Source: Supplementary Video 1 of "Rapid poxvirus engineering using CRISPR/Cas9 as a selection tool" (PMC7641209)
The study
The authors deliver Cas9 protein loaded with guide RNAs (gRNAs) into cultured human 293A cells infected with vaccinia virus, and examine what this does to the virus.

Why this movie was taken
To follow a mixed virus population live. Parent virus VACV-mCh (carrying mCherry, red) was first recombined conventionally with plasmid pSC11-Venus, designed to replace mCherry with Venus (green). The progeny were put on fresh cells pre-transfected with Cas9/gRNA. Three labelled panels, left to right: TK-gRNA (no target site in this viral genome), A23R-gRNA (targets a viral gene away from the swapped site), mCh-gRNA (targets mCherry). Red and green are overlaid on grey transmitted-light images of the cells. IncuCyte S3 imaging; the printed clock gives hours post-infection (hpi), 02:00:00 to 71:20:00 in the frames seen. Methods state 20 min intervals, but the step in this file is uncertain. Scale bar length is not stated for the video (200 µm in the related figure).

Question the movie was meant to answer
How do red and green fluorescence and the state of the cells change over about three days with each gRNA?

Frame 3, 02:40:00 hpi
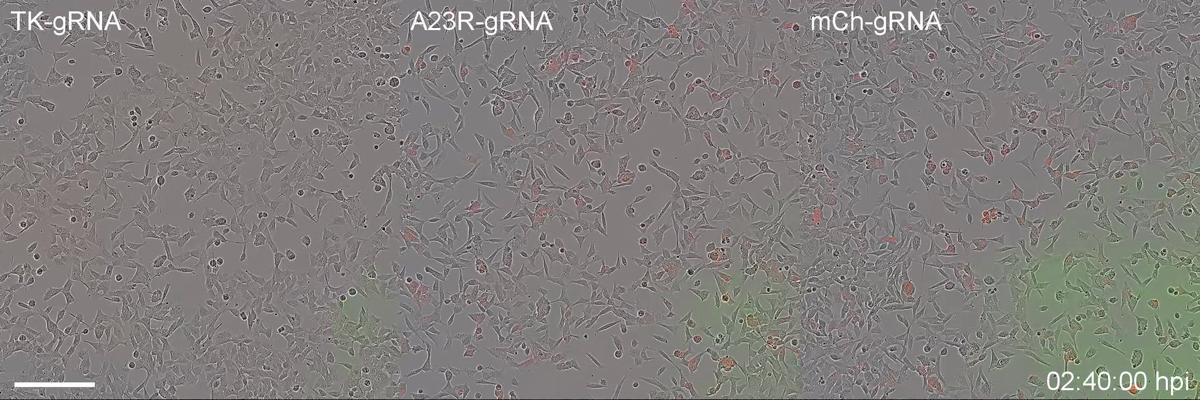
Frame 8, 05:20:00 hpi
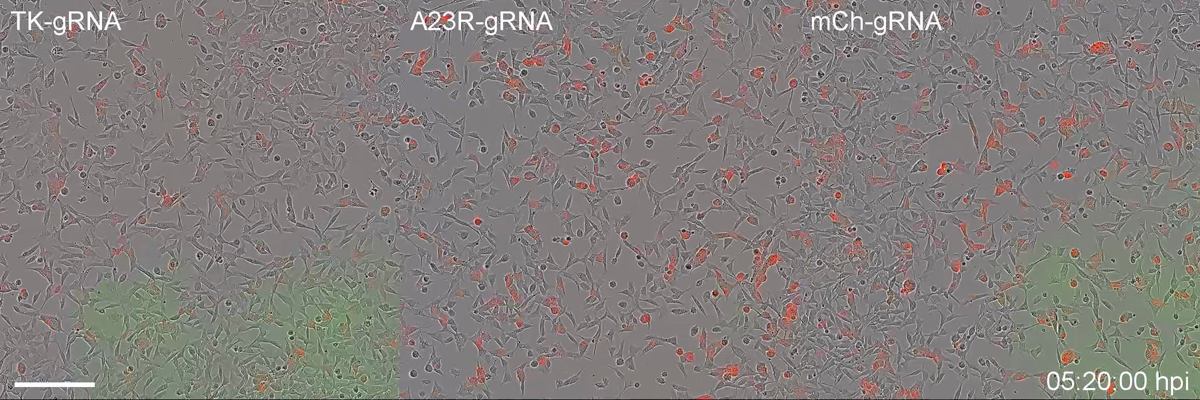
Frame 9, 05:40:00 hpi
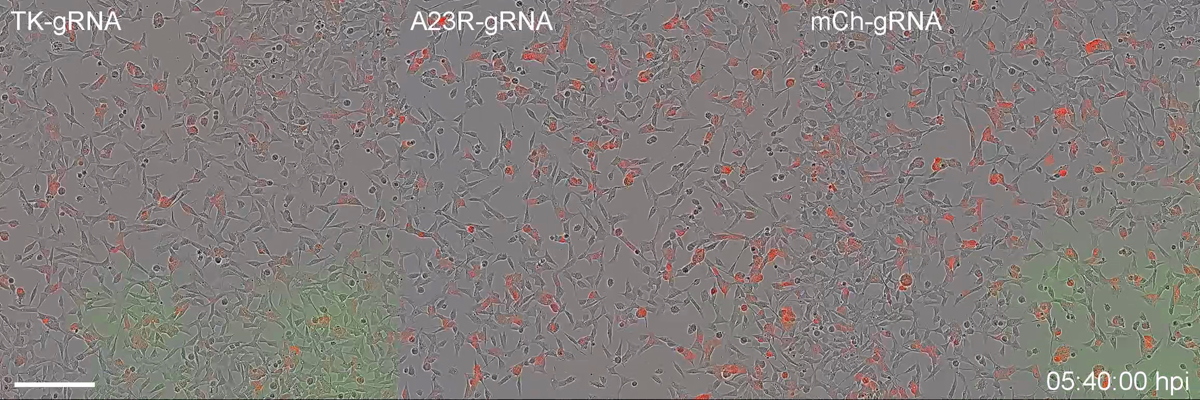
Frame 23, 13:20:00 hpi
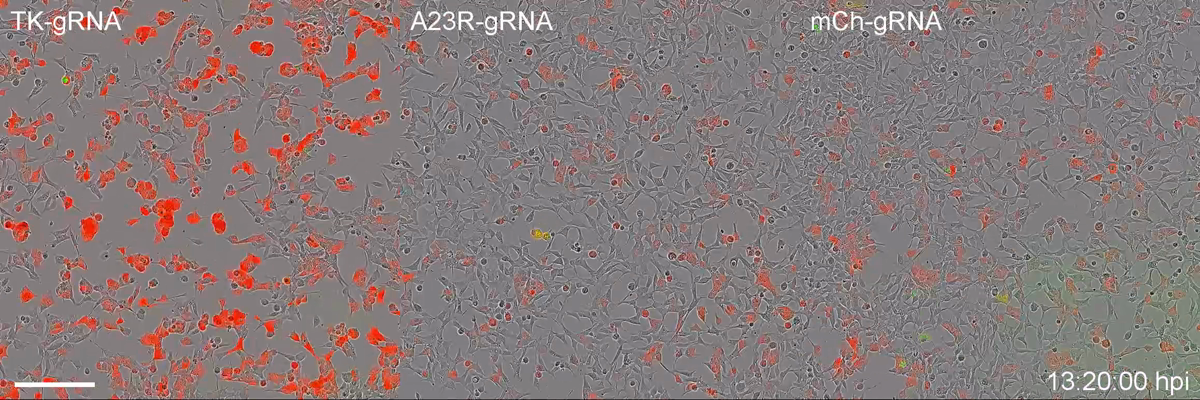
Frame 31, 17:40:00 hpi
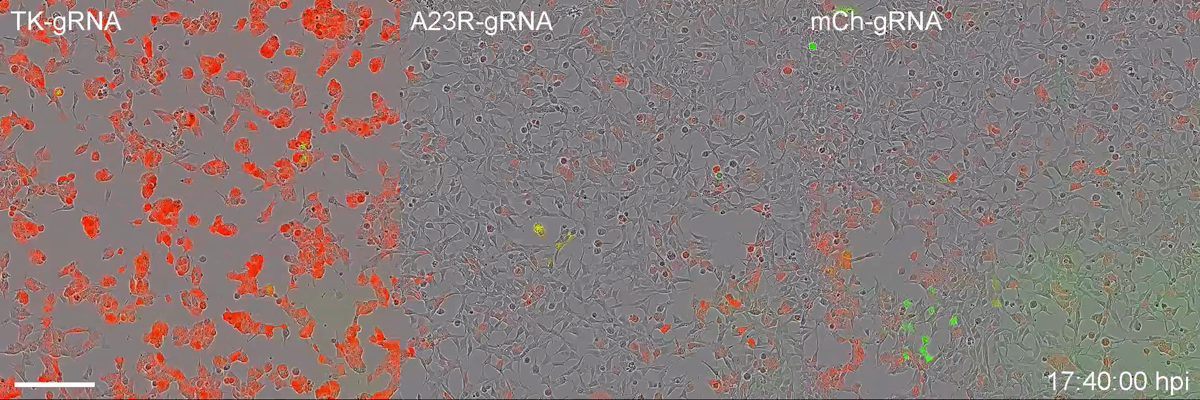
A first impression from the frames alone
Two unrelated targets give nearly the same rise-then-fade of mCherry. mCherry climbs until about 9:40-10:40 hpi and falls by nearly half by 13:20 in both targeted wells, while the untargeted TK well surges. The shared timing is notable because the genes differ: A23R is needed for intermediate and late expression, whereas mCherry is dispensable for the virus. If only the function of the cut gene mattered, mCh-gRNA genomes should still replicate. Similar kinetics suggest that the break itself stops genome amplification, probably after the core releases its DNA. Protein turnover, dilution by dividing cells and loss of dying cells could all add to the fade.

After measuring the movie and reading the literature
Cutting either viral gene makes red glow fade
In vaccinia-infected cells loaded with Cas9, red fluorescence made by the virus rose for about ten hours and then fell by nearly half in both wells, whether Cas9 was aimed at a gene the virus needs or one it does not; this fits the paper's own finding that either cut cripples the virus, but it does not show that a cut stops all copying of viral DNA.

The fade is real in this movie. Among red spots chosen before the peak, 74 of 76 in the A23R well and 80 of 86 in the mCherry well were dimmer at 13:20 than at 9:40 hours, against 5 of 58 in the untargeted TK well; choosing spots later gave the same answer. Mean red fell to 0.55 and 0.60 of its peak while TK nearly tripled. This is one well and one field per guide.

Several results limit it. Brightness is uncalibrated, with later steps that dim TK while brightening a targeted well. The two targeted wells fall nearly in step while TK surges, which shared rescaling would also produce; but one of nine regions in the mCherry well does not fall and eight do, so rescaling is not the whole cause. TK lights up late and is a poor clock. Measuring at fixed positions failed as a test because cells move. Field jumps occur before the fade, none during it.

The tests that the mechanism needs cannot be run here: nuclease-dead Cas9, a replication-blocked well, genome counts at 8-14 hours and a death marker. The genome counts that do exist go against the strong claim. With mCherry cut, the distant A23R site rises to about 10^5 copies by 4 hours as in the control, and the reverse holds; the cut site lags but still rises. So a break does not stop all genome copying, at least early. Copying of severed arms is plausible, since linear DNA with vaccinia hairpin ends can replicate, but that link is inference.

The weaker claim stands better. The reporter is early, and vaccinia lacking A23R still expresses early genes and copies its DNA, so loss of A23 alone would not predict a fade. The authors already conclude that essential and non-essential targets impair the virus similarly. Against strict equality, A23R selection lowers later titres more than mCherry selection in Supplementary Figs 3 and 4; outgrowth of uncut virus may explain part of that.

Why existing mCherry disappears is untested: spot number and intensity both drop, and cell loss, shape, dilution and turnover are not separated. The paper's stills at 0, 24, 48 and 72 hours miss the event, so only the hourly time course is new. Outside vaccinia the outcome varies: cutting non-essential genes reduces HSV-1, but not HCMV, and hardly affects EHV-1. I rate this a modest kinetic detail of a known result.

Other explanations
1. Display rescaling (as sole cause 0.06; contributing 0.25). For: A23R and mCh fall nearly in step as TK surges (ratio 0.91-0.97) and uncalibrated steps occur later; A23R background drifts. Against: mCh lower-left does not fall (1.08) while the other eight ninths fall to 0.32-0.66; TK has 0 of 9 regions and 5 of 58 spots falling. Raw images would settle it; not available.
2. Loss, rounding or detachment of infected cells as the main cause of the fade (0.25; overlaps with the best explanation). For: spot count falls 99 to 84 and 131 to 76. Against: most spots that can be followed dim in place, though the tracker can switch between neighbours. Cell death was not measured.
3. Loss of the cut gene's function, separately in each well (0.08). For: cutting mCherry removes the reporter; A23 loss blocks later stages; A23R selection lowers titre more. Against: A23R-deleted virus keeps early expression and DNA replication; Fig. 3c titres do not differ.
4. Cas9 or transfection effect without cutting (0.03). Against: TK-gRNA carries the same Cas9 and does not fade. Binding without cutting is untested.
5. Difference in infection timing between wells (contributing 0.3). For: TK red lags at frame 8. It weakens the comparison with TK but does not explain a fall in both targeted wells.

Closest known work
PMC7641209 (source, opened) is nearest: cutting an essential or a non-essential gene hurts vaccinia similarly, by titre and qPCR. Left as new: only the hour-by-hour reporter rise and fade in one well per target.
PMC4928872 (opened, passages): HSV-1 falls on targeting non-essential US3/US8, though less than for essential genes, and the authors conclude a cut alone can be enough; HCMV non-essential targets have no effect. Endpoint flow cytometry.
PMC10975850 (opened, passages): in EHV-1 the non-essential target has negligible effect; opposite outcome.
PMC5461411 (opened, passages): A23R-deleted vaccinia keeps early expression and DNA replication; no Cas9.
PMC1079961 (opened, passages): circular plasmids and linear minichromosomes with hairpin ends replicate in vaccinia-infected cells, ordinary linear plasmid does not; no Cas9.
PMC10025986 (opened, passages): adenovirus E1A targeting; no essential/non-essential kinetic comparison in the passages seen.
Search hits only, not opened: PMC9321979, PMC5795463, PMC5780455.

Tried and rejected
Field jumps as the cause: present before the fade, absent during it. Correction: in a check the jumps were registered as shifts that came back, but TK tracks still passed through frame 17 with blank margins, so TK counts are now taken from a check, which skips jumped frames. Bias from choosing spots at the peak: removed by choosing at frames 12, 20 and 23; the fade stays. Fixed-position measurement: uninformative, it also reports falls in the rising TK well. Uniform gain change: rejected only as sole cause. Background as gain marker: ambiguous. Reporter half-life search gave nothing directly usable, so no claim is made on mCherry turnover. Searches for a transient early-reporter fade in poxvirus found no match; ten or fewer searches are not proof of absence.

